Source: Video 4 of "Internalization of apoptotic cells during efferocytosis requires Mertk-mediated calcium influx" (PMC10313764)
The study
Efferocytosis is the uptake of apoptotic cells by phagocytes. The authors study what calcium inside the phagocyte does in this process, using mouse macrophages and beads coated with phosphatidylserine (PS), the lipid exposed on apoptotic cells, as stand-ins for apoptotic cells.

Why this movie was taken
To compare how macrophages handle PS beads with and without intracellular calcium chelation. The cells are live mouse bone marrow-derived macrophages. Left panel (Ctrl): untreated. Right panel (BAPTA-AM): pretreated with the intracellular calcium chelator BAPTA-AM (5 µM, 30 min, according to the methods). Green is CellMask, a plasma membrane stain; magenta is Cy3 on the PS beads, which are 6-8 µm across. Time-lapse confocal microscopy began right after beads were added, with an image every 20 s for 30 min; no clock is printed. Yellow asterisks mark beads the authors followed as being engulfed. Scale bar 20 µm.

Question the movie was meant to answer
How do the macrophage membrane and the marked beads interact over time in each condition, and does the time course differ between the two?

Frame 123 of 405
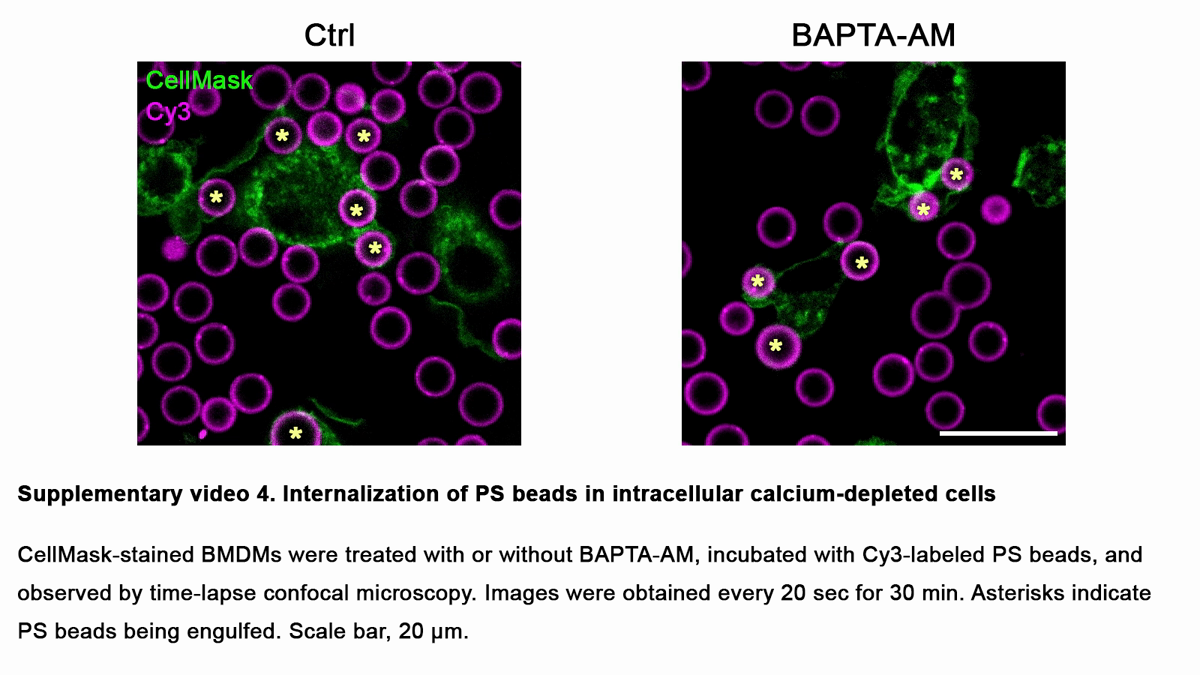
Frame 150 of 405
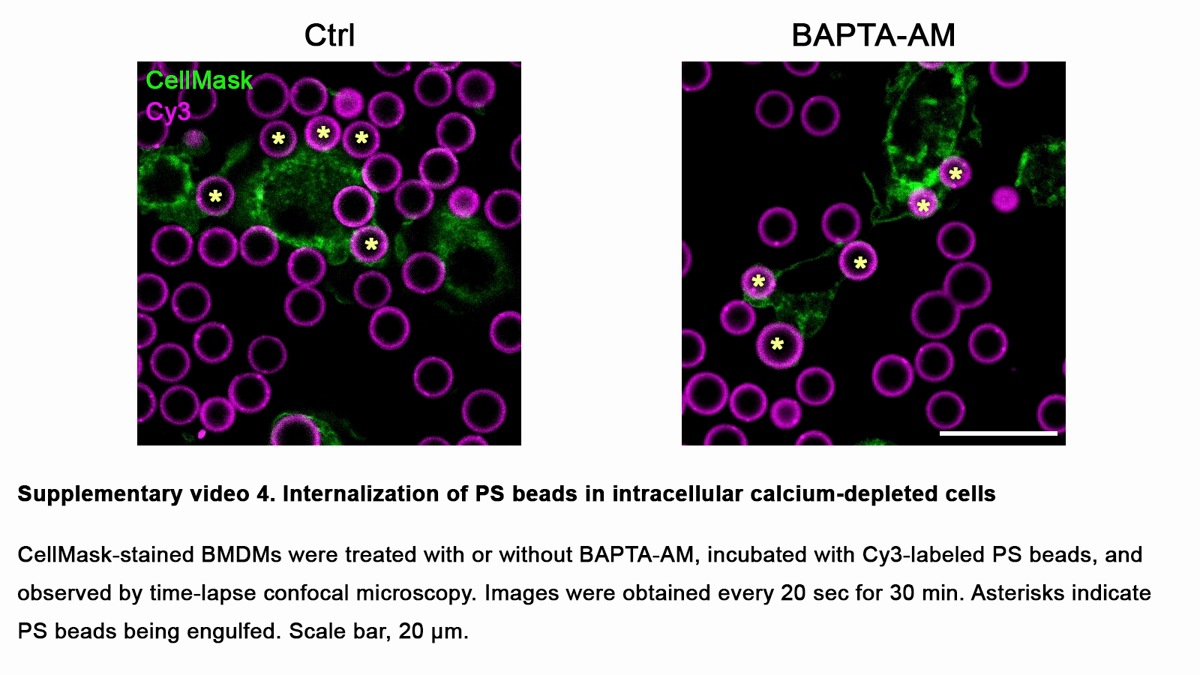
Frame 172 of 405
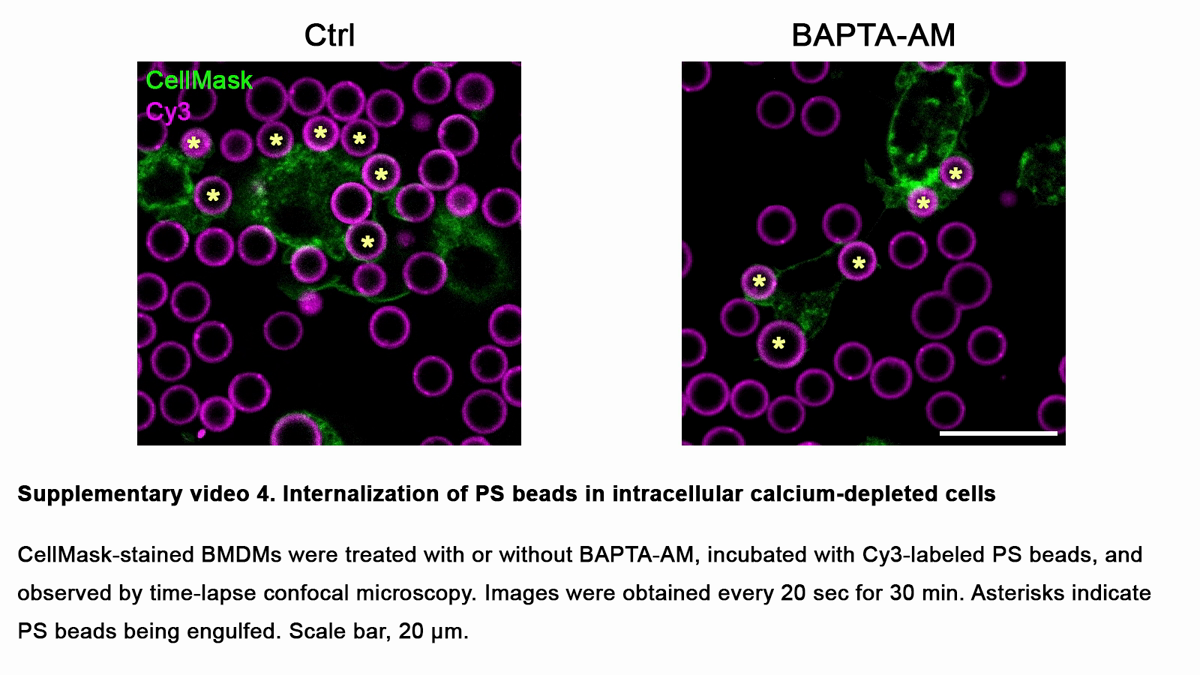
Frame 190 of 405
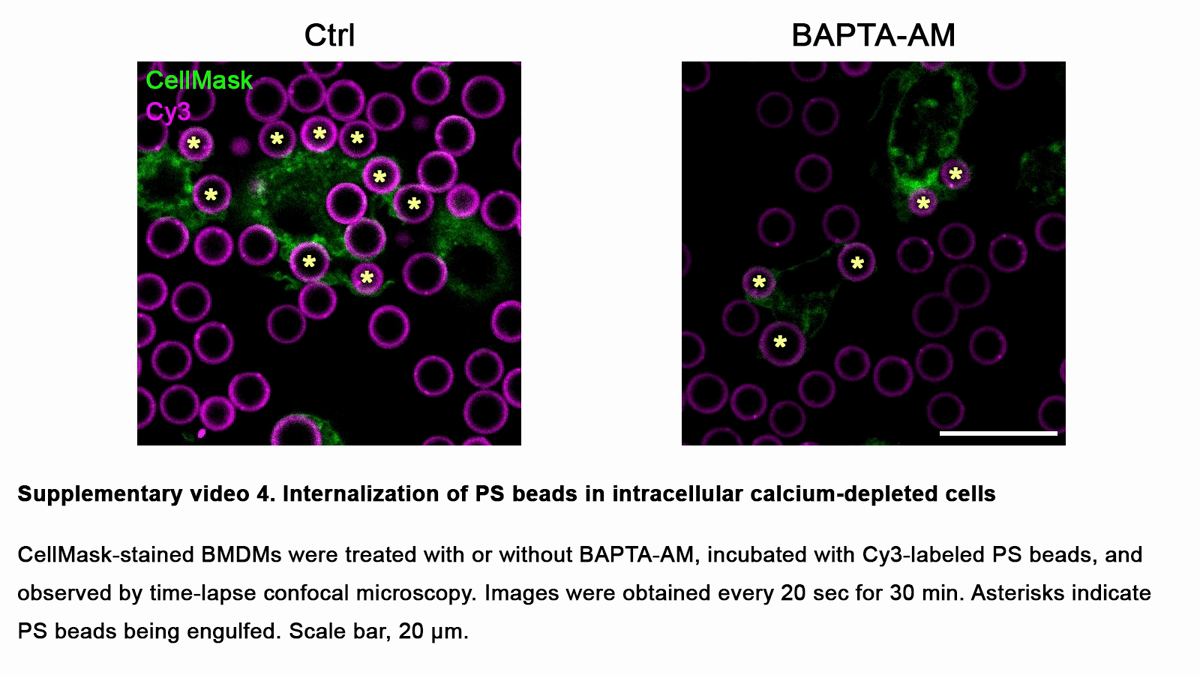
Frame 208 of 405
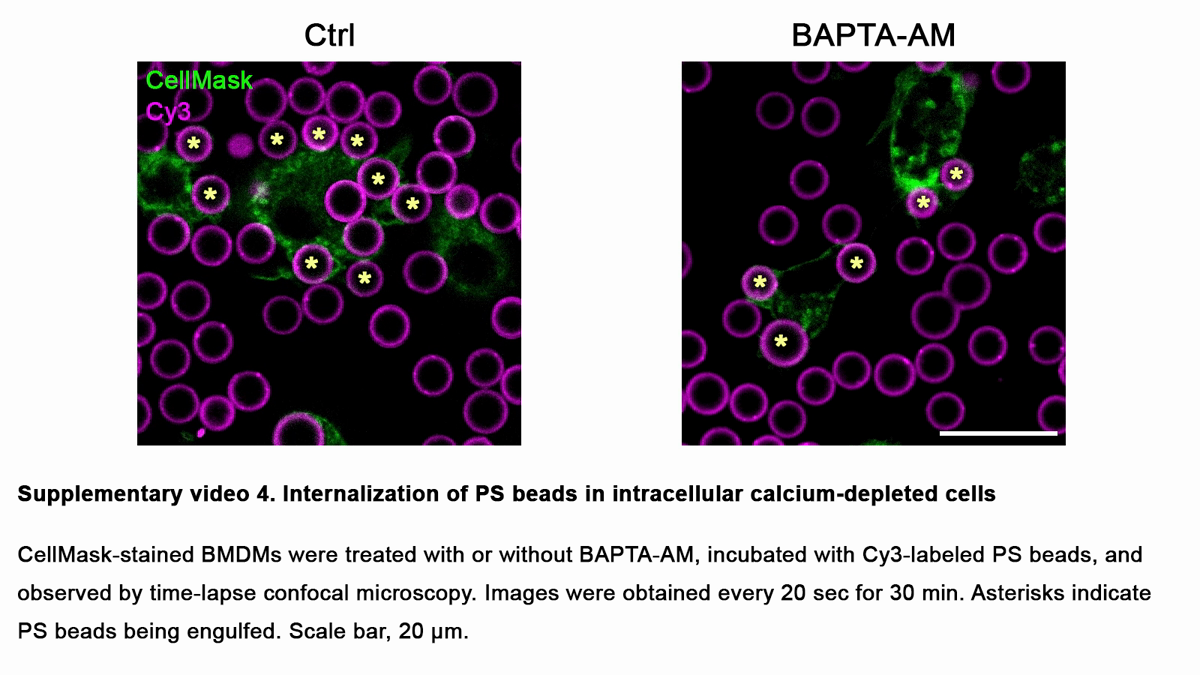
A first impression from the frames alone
One bead seems to be lifted and put back about three times without being taken up. Seen: the bead settles into a ring by about frame 123. It becomes a filled disc at 172-184 while the long CellMask sheet sweeps past, and is a ring again by 190. It nearly vanishes at 241, when folds are bright beside it, and is back at 253. It is a filled disc again at 298-312 and a ring from 321, when a thin CellMask strand reaches toward it. Neighbouring beads mostly stay as rings, so field-wide focus drift does not explain it. It also shifts sideways toward the cell's bead cluster and then back. Inference: a bead resting near the glass can hardly sink, so thin or out-of-plane membrane probably raises it and lets it down, as in repeated failed cups or ruffle-driven handling. Earlier notes treated two of these exits separately and did not recognise a repeated cycle. Bead identity between sampled frames is inferred from position.

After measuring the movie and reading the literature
One bead beside a macrophage bobs three times
Over about 12 minutes one uneaten bead beside a macrophage leaves the focal plane and returns three times, most likely because nearby membrane folds and the uptake of the bead touching it nudge it upward, although the cause was not tested.

What decides the cause, z-stacks, PS-free beads and an isolated bead, does not exist in these files. The event is established for one bead; its cause is not.

Beads dropped onto macrophages sink, rest on the glass and appear in one confocal plane as magenta rings. One unmarked bead below a control macrophage lands as a disc, becomes a ring at T26, and turns back into a disc at T36-T39, T52-T54 and T65-T68, returning to a ring each time. A detector run over 315 tracks in seven panels found the same three events, and no other track with three confirmed by eye. Supplementary video 6 proved to be the same field in DIC and SiR-actin, five samples offset. It shows one bead throughout, defocusing at the same times; DIC size and confocal filling correlate at -0.88. Neighbours stay in focus, so this is neither focus drift nor bead exchange.

The bead touches another being engulfed, whose F-actin arc spans the first two excursions. The first starts as a membrane sheet arrives. In two of three excursions the bead's in-plane cap carries about two to three times the membrane stain of free discs, so membrane probably touches its lower side. In the second it does not, which fits only sideways squeezing. A faint strand accompanies the third. No excursion shows an actin cup round this bead. I favour passive jostling (inference, about 60%) over failed cups (about 15%).

Evidence against is real. The bead stays put at T56-T62 despite contact of 0.12-0.19, so contact is not sufficient. Five brief events in ML-7 and MLCK KO panels were called far from visible membrane, although some may be bead replacement; in video 4 there were none in 2,025 free bead-frames. Stain on the cap is at baseline at the start and end of excursion 1.

Single excursions beside membrane recur in the untreated panels of videos 7 and 8, so being nudged out of plane is fairly ordinary; three cycles occurred once.

The paper's figures of this field, 1F and 2A, do not mark the bead and the passages read do not discuss it. Failed uptake with release (PMC8585483) and retracting ruffles (PMC7948798) are known. What remains new is one well-tracked example, and a modest caution: in single-plane movies a disc or vanished bead need not mean uptake (inference).

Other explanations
1. Repeated failed phagocytic cups on this bead (about 15%). For: cap membrane in 2 of 3 excursions; PS-coated; not enclosed by T89 nor by about T93 in video 6. Against: 0 of 3 excursions show an F-actin cup round it, while the same channel shows cups on neighbours. SiR-actin at the cap in excursion 3 (3-9) is matched at its own landing (4-8), so it does not count for this.
2. Pulling by a strand or filopodium (about 12%, excursion 3 only). For: with green boosted, a faint patch or strand leads to the bead at T62-T67 and another touches it at T69-T74. Against: not seen in excursions 1 and 2; T69-T74 is during the return.
3. Flow or bumping by free beads (about 10%). For: 5 events were called more than 44 px from detected membrane, 2 in ML-7 and 3 in MLCK KO, against 464 and 197 free ring bead-frames there, which is not rarer than near membrane. Several may be bead replacement: in ML-7 neighbours changed together, and some KO ones lie at the edge. Against: in video 4 itself 0 events in 2,025 ring bead-frames farther than 46 px from membrane. Two calls at 29 and 32 px were beads drifting out of the window.
4. Bead exchange (about 2%). Against: 20 s track and DIC.
5. Focus drift (below 1%). Against: neighbours stay rings.

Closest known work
Nearest, opened at passages: PMC8585483 (Vorselen 2021). Macrophages try and fail to ingest IgG-coated soft particles: partial eating about 14%, sudden popping release about 24%, rare for stiffer targets. Same: a target is handled and let go. Differs: strong F-actin and target deformation; here a polystyrene PS bead, no cup seen, three slower excursions.
Opened at passages: PMC7948798 (Walbaum 2021). 3D live imaging; ruffles extend, roll over particles and readily retract. Same: mobile ruffles on particles. Differs: complement/IgG red cells; no cyclic lifting in the passages read.
Opened at passages: PMC7262594, lamellipodial and filopodial phagocytosis in Drosophila; no repeated lifting in the passages returned.
Abstract only: PMC11596049, engulfment of coupled coated and uncoated beads.
Left as new: one documented bead going out of plane and back three times without an actin cup. Eight searches of open titles and abstracts found no match; that does not show it is unreported.

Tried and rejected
First detector run was contaminated by yellow asterisks; rerun with stars masked. Calls from drifting beads or label pixels were rejected by eye. A bead at the left cell in video 4 (T18-T28) and one under a ruffle (T20-T22, soon asterisked) looked similar but are not counted: exchange or uptake could not be excluded. First comparison with video 6 by frame number was misaligned; corrected to 5 samples by image correlation. SiR-actin at the cap was dropped because its landing and some free discs show as much. The first filled-disc list included rings and was replaced. BAPTA panel: 0 events in 778 near-cell bead-frames, control 1,945 bead-frames; cells and crowding differ, so no calcium effect is claimed.

